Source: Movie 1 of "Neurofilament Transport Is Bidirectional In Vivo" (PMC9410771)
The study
The authors use fluorescence photoactivation to study how neurofilaments, the space-filling polymers of the axon, are transported in myelinated axons of nerves dissected from hThy1-paGFP-NFM transgenic mice, at different ages and positions along the nerve.

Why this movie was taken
It is the basic experiment in an 8-week-old male tibial nerve, excised, desheathed and perfused with oxygenated saline at 37°C. The neurons express a low level of neurofilament protein M tagged with photoactivatable GFP (white), which becomes fluorescent after violet light. A 40 µm long segment of each axon was activated once, across the whole field. Single filaments cannot be resolved. Single panel, spinning disk confocal, 100× objective; several axons lie side by side, separated by their myelin sheaths (not labelled). Proximal (toward the cell body) is left, distal is right. Frames about 30 s apart for 30 min; clock in minutes:seconds, with 00:00 being 1 min after activation. Imaging light can bleach the GFP. No scale bar.

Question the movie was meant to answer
What happens over time to the fluorescence inside the activated segments, at their two ends, and in the axon on either side?

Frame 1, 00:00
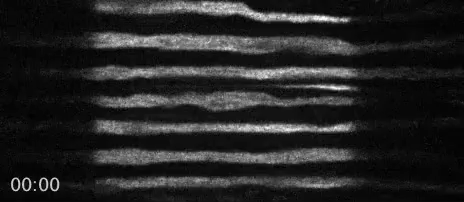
These myelinated axons are packed with neurofilaments, long polymers that set axon calibre and so help set conduction speed. Filaments are built mainly in the cell body and supplied by slow axonal transport. In other work, kinesin and dynein carry them along microtubules in short, fast runs in both directions, separated by long pauses, with a net drift toward the axon tip.

Here photoactivation has marked only the NFM-containing polymer that lay within one 40 µm stretch. The dark axon on either side is presumably just as full of neurofilaments whose paGFP was never activated, so the experiment asks whether marked filaments stay, leave in one or both directions, or shift as a block.

One minute after activation, nearly all the marked NFM is still in place: about seven axons, plus a thin profile that is either a small axon or one grazed by the focal plane, carry signal between roughly aligned, fairly steep ends. The signal fills the width of each axon and follows its varying calibre, as expected for a space-filling network, while unlabelled myelin separates neighbours. Faint signal already extends beyond the ends, most clearly distally in two axons, and an isolated faint streak lies roughly 15 µm beyond the fourth axon's distal end, with darkness between. It could be early departures, diffusing unassembled subunits, stray activation or background; one frame cannot decide.

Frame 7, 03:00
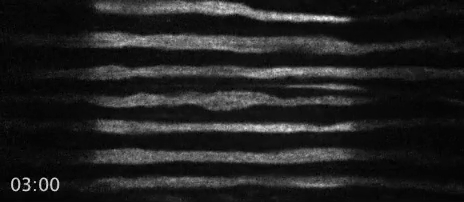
Marked neurofilaments have begun to leave the segments in both directions, while most stay put. Distally, the flanking axon gains signal most in the third, fifth and lowest axons; proximally, the gain is clear in the second axon and slight in the fourth. The thin profile's distal tip also lengthens into a faint taper. A gain outside the segment cannot come from bleaching, and it shows that the faint flank signal noted earlier is not just fixed stray activation or background.

The segments dim modestly, by roughly 13% on average, through departure, bleaching or both. They do not shift as a block: their ends stay near their original positions, as expected if only a minority of filaments is moving at any moment. In the fifth axon, a dim band near the proximal end becomes less distinct, perhaps as marked filaments mix locally, though a small focus change could do the same.

Motor-driven runs both ways would probably explain the spread; freely diffusing subunits may contribute. The distal gain is the larger in most axons, which fits a net drift toward the axon tip, but the second axon gains on both sides and the top axon hardly at all, so this is a tendency in one field, not yet a rule.

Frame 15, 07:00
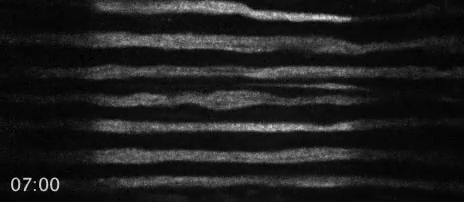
Marked neurofilaments keep trickling out of both ends, a few at a time, while most remain parked. The second axon has gained signal out to both limits of view, roughly 15 µm beyond the segment, and the third axon's distal flank stays lit to the edge, as it was at the start. Export is now also clear in axons that lagged: the fifth, sixth and lowest axons brighten further distally, and the third, fifth and sixth now gain proximally too. The third axon's distal end blends into its flank, whereas the top axon keeps a comparatively sharp proximal edge. Axons therefore seem to differ, though calibre and focal depth also affect how much flank signal we see.

The segments dim slowly, without a sudden loss, to about three quarters of their starting signal, and bleaching probably contributes. Their ends barely shift, and the fourth axon's swellings stay put, so these look like fixed variations in calibre or focus rather than travelling packets of polymer. The thin profile fades and becomes visible farther proximally within the segment, perhaps by local filament movement or a slight focus change.

Gradual export fits filaments leaving long pauses at different times for brief motor-driven runs. Diffusing subunits are not excluded. The fifth and lowest axons have gained more distally than proximally, but the second has not, so axons do not share one balance.

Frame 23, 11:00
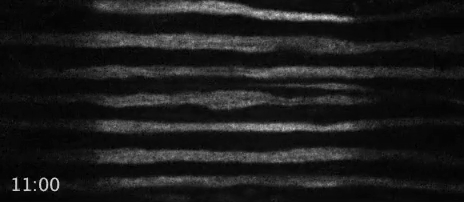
Marked neurofilaments continue to leave gradually, with no new phase: the segments dim further, to about two thirds of their starting signal, while the flanks mostly hold theirs. Bleaching should dim both, so flanks that keep pace suggest continuing resupply from the segment. In the third axon, the distal flank now carries about three quarters of the signal of the thinning proximal half of the segment, so that end is hard to place. The second axon's flanks also remain filled on both sides, though the distal one has begun to fade.

The slow pace helps separate the explanations. Small, freely diffusing subunits should spread over tens of micrometres within a few minutes, so a large free pool would probably have dispersed by now. Most marked NFM therefore behaves as long-paused polymer released bit by bit, although slow subunit exchange is not excluded.

The top axon keeps a fairly distinct proximal edge, and the fourth axon's large swelling stays put, so there is still no block movement. The distal flanks of the fifth, sixth and lowest axons hold or edge upward while their segments fade, so marked filaments are probably still arriving there.

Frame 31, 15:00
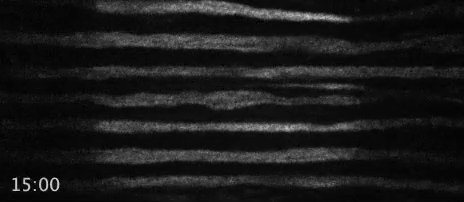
Marked neurofilaments keep seeping out at the same slow pace. The segments dim slightly, while the flanks of the second and third axons stay filled on both sides and the fifth axon's distal flank reaches nearly twice its starting signal. The second axon's proximal end now grades more smoothly into its flank, and the sixth axon's distal end remains distinct, so axons still differ.

Most axons do not visibly thin as they dim. Unmarked filaments probably enter from either side and replace those that leave, keeping the space-filling network and calibre steady, although bleaching also accounts for some of the dimming.

The discernible ends remain within about half a micrometre of their starting positions in most axons. That alone cannot exclude a slow block drift: at average velocities of about 0.06-0.12 mm/day estimated for mature mouse leg nerves (PMC10035772), even uniform movement would have carried each segment only about 1 µm by now. The signal gained on the proximal side is the better evidence, because a block sliding distally could not put marked polymer there. The fifth axon is the exception in position: its distal boundary softens and lies about 1 µm farther out, as its well-filled distal flank would predict.

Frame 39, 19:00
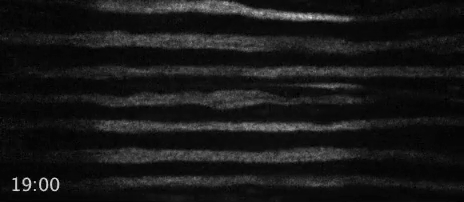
Marked neurofilaments go on leaving slowly, and the clearest change is at the fourth axon's proximal end, which softens as the flank beside it brightens. The distal ends of the fourth and sixth axons still taper into faint flanks, as they have since the first minutes, and those flanks change little. The top axon's thin distal end still stops comparatively abruptly. Such differences probably reflect how much polymer is moving in each axon, although focal depth could contribute.

The segments dim modestly along their length, not just at the ends. Short-range diffusion would erode the ends first, whereas motor-driven runs can carry filaments out from deep inside. Bleaching also dims the whole segment, so this pattern only hints at long runs. In the fourth axon, the thin stretch just distal to the large swelling fades faster than the swelling itself, either because more marked polymer leaves it or because it slips partly out of focus.

Landmarks within the segments, such as the fourth axon's swelling and the oblique brighter region in the third, stay put, again arguing against block movement. Both flanks remain labelled in most axons.

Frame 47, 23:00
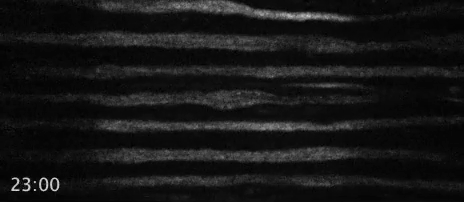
Marked neurofilaments keep leaving at the slow, steady pace seen before, and the axons enter no new phase. The segments dim slightly again, to a little under half of their starting signal, while the flanks of the second and third axons stay filled and the sixth axon's distal flank remains faintly labelled. The fifth axon still has a recognisable proximal edge after 24 minutes although its distal flank is well filled, so a sharp edge on one side does not mean that an axon exports little.

In the second axon, the dim gap within the distal half of the segment stands out slightly more. It has been there since the start, so it is more likely a place where the axon dips partly out of focus than a site of local filament loss.

Far beyond the fourth axon's distal end, the isolated faint streak seen since the first frame persists, and a second patch just beside it, roughly in line with the thin profile, is now clearer. Because the streak was already there one minute after activation and is separated from the segment by darkness, it is unlikely to be polymer that has travelled ahead; stray activation or autofluorescence in an axon grazing the focal plane is likelier.

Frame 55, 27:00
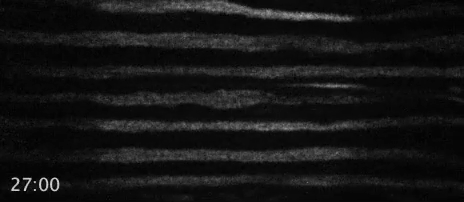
Marked neurofilaments continue their slow exchange with the neighbouring axon, and most labelled polymer that can still be placed remains near where it was activated, 28 minutes on. The segments dim slightly again, through departure plus bleaching, while the flanks of the second and third axons stay labelled on both sides. The third axon's proximal half has faded close to the level of its flank, so its boundary is hard to find, whereas the fifth axon keeps a recognisable proximal edge.

The staying power of such edges must be read with care. At 0.06-0.12 mm/day, the average velocities estimated for mature mouse leg nerves (PMC10035772), uniform transport would have carried them only about 1-2 µm. What argues for intermittent, two-way traffic is the combination: ends that soften near their old positions, and marked polymer lying beyond both of them.

The distal streak in line with the fourth axon and the patch beside it do not advance, so neither is visibly a travelling packet. They need stray activation, autofluorescence or an axon grazing the focal plane, rather than export from this segment. In most axons neither flank is gaining now; loss to bleaching and onward movement probably balances or exceeds arrival.

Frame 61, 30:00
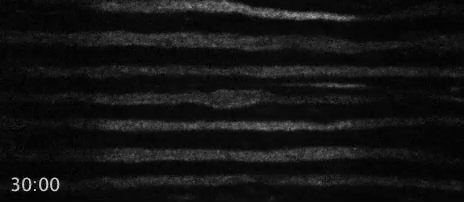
The axons end the half hour with slow neurofilament exchange and no new phase. Over these three minutes the segments and the thin profile dim only slightly, so departure cannot be separated from bleaching in this interval. The second and third axons still carry signal on both sides, while the top and fifth axons keep recognisable proximal edges. The fourth axon's swelling stays in place, and its contrast with the axon just proximal to it does not change lastingly.

Across the half hour the axons, although imaged together under the same light, have faded unequally: the top axon keeps about 55% of its starting segment signal, the fifth and sixth about 46%, the second and fourth about 36% and the third about 29%. Bleaching should be similar in all of them, so the differences probably reflect how much marked polymer has left, with focal depth as the main alternative. The third axon, with the most signal lost, also has the best-filled distal flank.

Marked polymer has thus spread into both flanks without the segment moving as a block. Because this nerve was cut from its cell bodies, that spread needs no continuing supply from them; motors and ATP within the axon probably drive it. Two-way spread alone does not prove this, but in related adult tibial nerves, blocking glycolysis kept activated segments sharp with negligible loss (PMC10035772).

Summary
Neurofilaments fill myelinated axons and set their calibre. In other work, motors move them along microtubules in brief two-way runs separated by long pauses. Photoactivation marked the NFM-containing polymer in one 40 µm segment of each axon, leaving its neighbours dark.

At 00:00, about seven axons and a thin profile held bright segments with steep ends, and faint distal flank signal was already present, clearest in the second and third axons. By 03:00-07:00 most flanks gained signal as the segments began to dim: distally most in the fifth and lowest axons, proximally most in the second. From 11:00 to 23:00 the segments dimmed further while flanks mostly held, and the fifth axon's distal flank peaked near 15:00. By 30:00 the segments kept on average about 40% of their signal and were still recognisable in most axons, with most ends near their starting positions. Most axons showed no obvious thinning, probably because unmarked filaments replaced departing ones; the third axon's proximal half looked somewhat narrower as it faded. Marked polymer therefore spread gradually, probably by asynchronous motor-driven runs, while much of it stayed parked.

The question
The movie answers it partly. Fluorescence inside the segments falls gradually (compare 00:00, 15:00 and 30:00). The ends soften without visibly shifting as a block, to different degrees in different axons. Signal increases in the axon on both sides, mostly between 00:00 and 07:00, and persists to 30:00. Because bleaching cannot brighten a flank, the early gains on both sides support departure of marked NFM both proximally and distally. Fixed ends alone are weaker evidence, since uniform drift at 0.06-0.12 mm/day (PMC10035772) would shift them only 1-2.5 µm in half an hour.

Three things remain open. First, how much dimming is departure: segments in this study's glycolysis-inhibited nerve kept about 52%, and in an untreated female nerve 46%, against 40% here, so bleaching is probably a large part. Second, net direction: over the first four minutes, with an approximate bleaching correction, the 5 µm flanks gained about 1.7% of the segment's signal per minute distally and 0.7% proximally. The third, fifth and lowest axons carry most of that lead, the second does not share it, and the female nerve showed no lead. Third, whether motors drive the spread: the ends in the inhibited nerve still blurred somewhat, though in related tibial nerves inhibition kept segments sharp (PMC10035772). Single filaments are unresolved, so runs, pauses and reversals are inferred.

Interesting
1. Neighbouring axons seem to export at different rates and with different balances: the third keeps about 29% of its segment signal and the top about 55% under the same light, and the fifth fills its distal flank while keeping a proximal edge. Moving fractions may differ with calibre or axon type. Moderate confidence, since focal depth also varies. Test: bleach-corrected flank measurements from z-stacks, compared with calibre and nearness to nodes.

2. The second and third axons already carry distal flank signal at 00:00. This could be a fast-moving or unassembled NFM pool, or stray activation. Low confidence. Test: image before and within seconds of activation, repeat in energy-depleted nerve, and compare with freely diffusing paGFP.

3. The fourth axon's large swelling stays put while its marked polymer dims, and the thin stretch just distal to it dims faster. The swelling may be a stable local enlargement through which filaments pass, with calibre set by a balance of entry and exit. The fixed position is fairly certain, but turnover there is a guess because of bleaching and focus. Test: activate only the swelling, correct for bleaching, and count neurofilaments and microtubules by electron microscopy.

